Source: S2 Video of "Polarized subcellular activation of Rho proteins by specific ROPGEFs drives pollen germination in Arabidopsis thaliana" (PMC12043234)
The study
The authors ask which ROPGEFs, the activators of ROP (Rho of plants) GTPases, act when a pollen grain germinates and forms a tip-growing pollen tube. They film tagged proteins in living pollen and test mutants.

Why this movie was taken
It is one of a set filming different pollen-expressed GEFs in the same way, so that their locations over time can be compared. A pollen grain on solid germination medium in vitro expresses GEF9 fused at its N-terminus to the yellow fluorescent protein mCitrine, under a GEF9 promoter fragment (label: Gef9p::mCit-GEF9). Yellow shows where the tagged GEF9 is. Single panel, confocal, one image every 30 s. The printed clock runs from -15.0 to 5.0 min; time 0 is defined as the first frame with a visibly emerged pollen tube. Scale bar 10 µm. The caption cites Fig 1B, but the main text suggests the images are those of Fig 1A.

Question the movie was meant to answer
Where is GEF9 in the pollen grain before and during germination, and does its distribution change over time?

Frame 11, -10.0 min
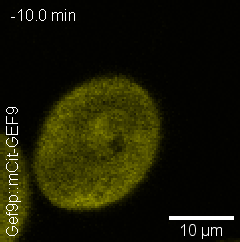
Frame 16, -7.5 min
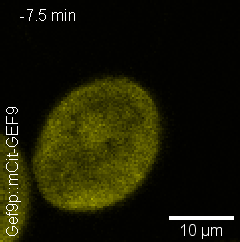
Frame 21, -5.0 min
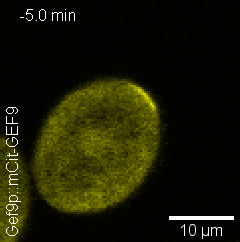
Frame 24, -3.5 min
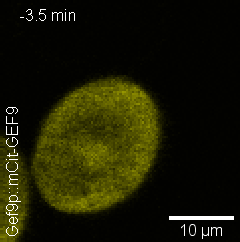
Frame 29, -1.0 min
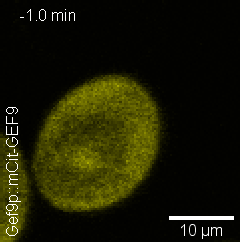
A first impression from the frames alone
GEF9 membrane cap is a short pulse that ends about four minutes before outgrowth. The cap edge first gains signal near -7.0 min, is a clear line from -6.0 to -5.0 min, weakens at -4.5 min and is gone as a line by -4.0 min. The wall bulges only at 0 min. A ROP activator that leaves before growth suggests a trigger followed by removal, with other GEFs or already active ROP perhaps holding the domain (inference). Both arrival and loss are fast, so loss looks like a regulated switch (phosphorylation, partner loss or feedback) rather than slow decay.

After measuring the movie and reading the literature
GEF9 cap appears briefly before pollen tube emergence
In this one pollen grain a growth-switch activator gathers on a patch of the cell edge for about two minutes, leaves that edge, and returns nearby when the tube starts to grow, a two-step pattern that the source paper itself reports as a main result.

The tests that would settle mechanism (z-stacks, two markers in one grain, a mutant that fails to leave) cannot be run on these files, so only the pattern is judged here.

A pollen grain must choose one point from which to push out a tube. GEF9, an activator of ROP GTPases, is mostly spread through the grain. The first reader noticed that it forms a bright edge cap that disappears about four minutes before the bulge.

The pixels agree, in one grain. The cap is secure from -6.0 min, peaks at -5.0 min at about 20 baseline SD, and lasts 2.0 min at half height. Other rim sectors reach up to 8.4 SD, so the claimed start at -7.0 min is within noise. Brightness and sharpness elsewhere do not fall, so bleaching or gross defocus is not the cause. As the line fades, a broad cloud appears beneath it. The bulge forms 3-4 um along the rim, and GEF9 gathers again at the young tip.

In the other movies, 3 of 3 cap-forming GEFs (GEF8, GEF11, GEF9 without its N-terminus) show an early cap, a loss and a return; GEF12 has no sharp cap. GEF11 goes against the reader's general idea, since its second cap is present from -3 min to emergence. A reporter of active ROP keeps an edge line until emergence, and its average stays raised in S7A. This is compatible with active ROP holding the domain, but the grains differ.

The source paper reports the finding directly: it names the accumulation biphasic, gives durations of 2-12 min with a 4.8 min mean for GEF9, says it is lost and reappears, and proposes initiation and tip growth as the two roles. Fig 1B is a kymograph of this grain with both phases marked, and Fig 1D plots 14 grains. Timing is stated to be variable, so the four-minute gap is one grain's value. Earlier work saw one or two ARO1 pulses under the future exit (PMC4404733).

The regulated switch-off is untested. Phospho-site mutants of GEF8 change how often and how strongly it polarises, and do not address removal. 

One leftover is the inward cloud, plotted but not discussed in the passages I read. Tested in the other movies, its lag is inconsistent (0.5-3.5 min, one weak correlation), and CRIB4 shows it too, so it is probably not specific to GEFs. Verdict: real, already reported, low score.

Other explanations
1. The cap slides out of the single plane or along the rim. For: the bulge is 3-4 um away; caps drift in 3 of 3 other cap-forming movies; the paper reports shifts in about 50%. Against: constant edge sharpness, a new cloud in the same plane, no line travelling along this rim, and a 14-grain average in Fig 1D that falls to about 1.0 before emergence. About 0.15 as main cause.
2. Bleaching or display change. Control edges do not fall. About 0.02.
3. Bright cytoplasm rather than membrane recruitment. Against for the cap: at -6.0 and -5.5 min the rim is bright with little rise inside (120/83; 151/98). Likely for the later cloud: subcortical brightening also lags the edge in CRIB4, which is not a GEF.
4. Removal by phosphorylation. GEF8 S518A polarises in 14% and S518D in 69% but weaker; this concerns how often and how strongly GEF8 polarises, not removal, and is GEF8, not GEF9. Undetermined.
5. Active ROP holds the domain in the gap. Compatible: CRIB4 line to emergence in S18, Col-0 average about 1.3 from -9 to 0 min in S7A. Against a firm claim: different grains, individual CRIB4 traces vary widely, and the paper says its timing is similar to that of the GEFs.

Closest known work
Nearest: PMC12043234 (source, opened): same grain, same pulse, loss and return. Nothing of the core observation is left as new. 
PMC4404733 (opened): ARO1-GFP shows one or two peaks under the future site before germination (22 of 30 grains at 12-9 min; two thirds at 6-3 min); same transient pulses, but a different protein, described as vesicle-associated, imaged every 3 min. 
PMC5225640 (opened): SEC3A marks the future germination site; passages read describe no pulse. 
PMC6070293 (abstract only): fission yeast Ras1/Cdc42 patch that appears and disappears before stabilising; different organism and module.

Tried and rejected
Onset at -7.0 min (z 1.7, within noise), and at -6.5 min (z 5.0, within the range of other sectors). The first segmentation merged the neighbouring grain and the label, so its areas and left-side stripes were discarded. In a check a faulty ray near 80 deg and a shift of the grain after 0.5 min spoil the exit sector, so post-emergence values there were not used. Auto-centred kymographs use fixed masks and touch neighbours in GEF12 and CRIB4; used for timing only, and GEF12's edge ratio drifts up (0.7 to 1.25) from mask misfit, so its lack of a cap rests on viewing frames. The GEF-specific local pool idea was tested in a check and not supported. Bleaching, repeated frames, clipping and gross defocus were tested and rejected.

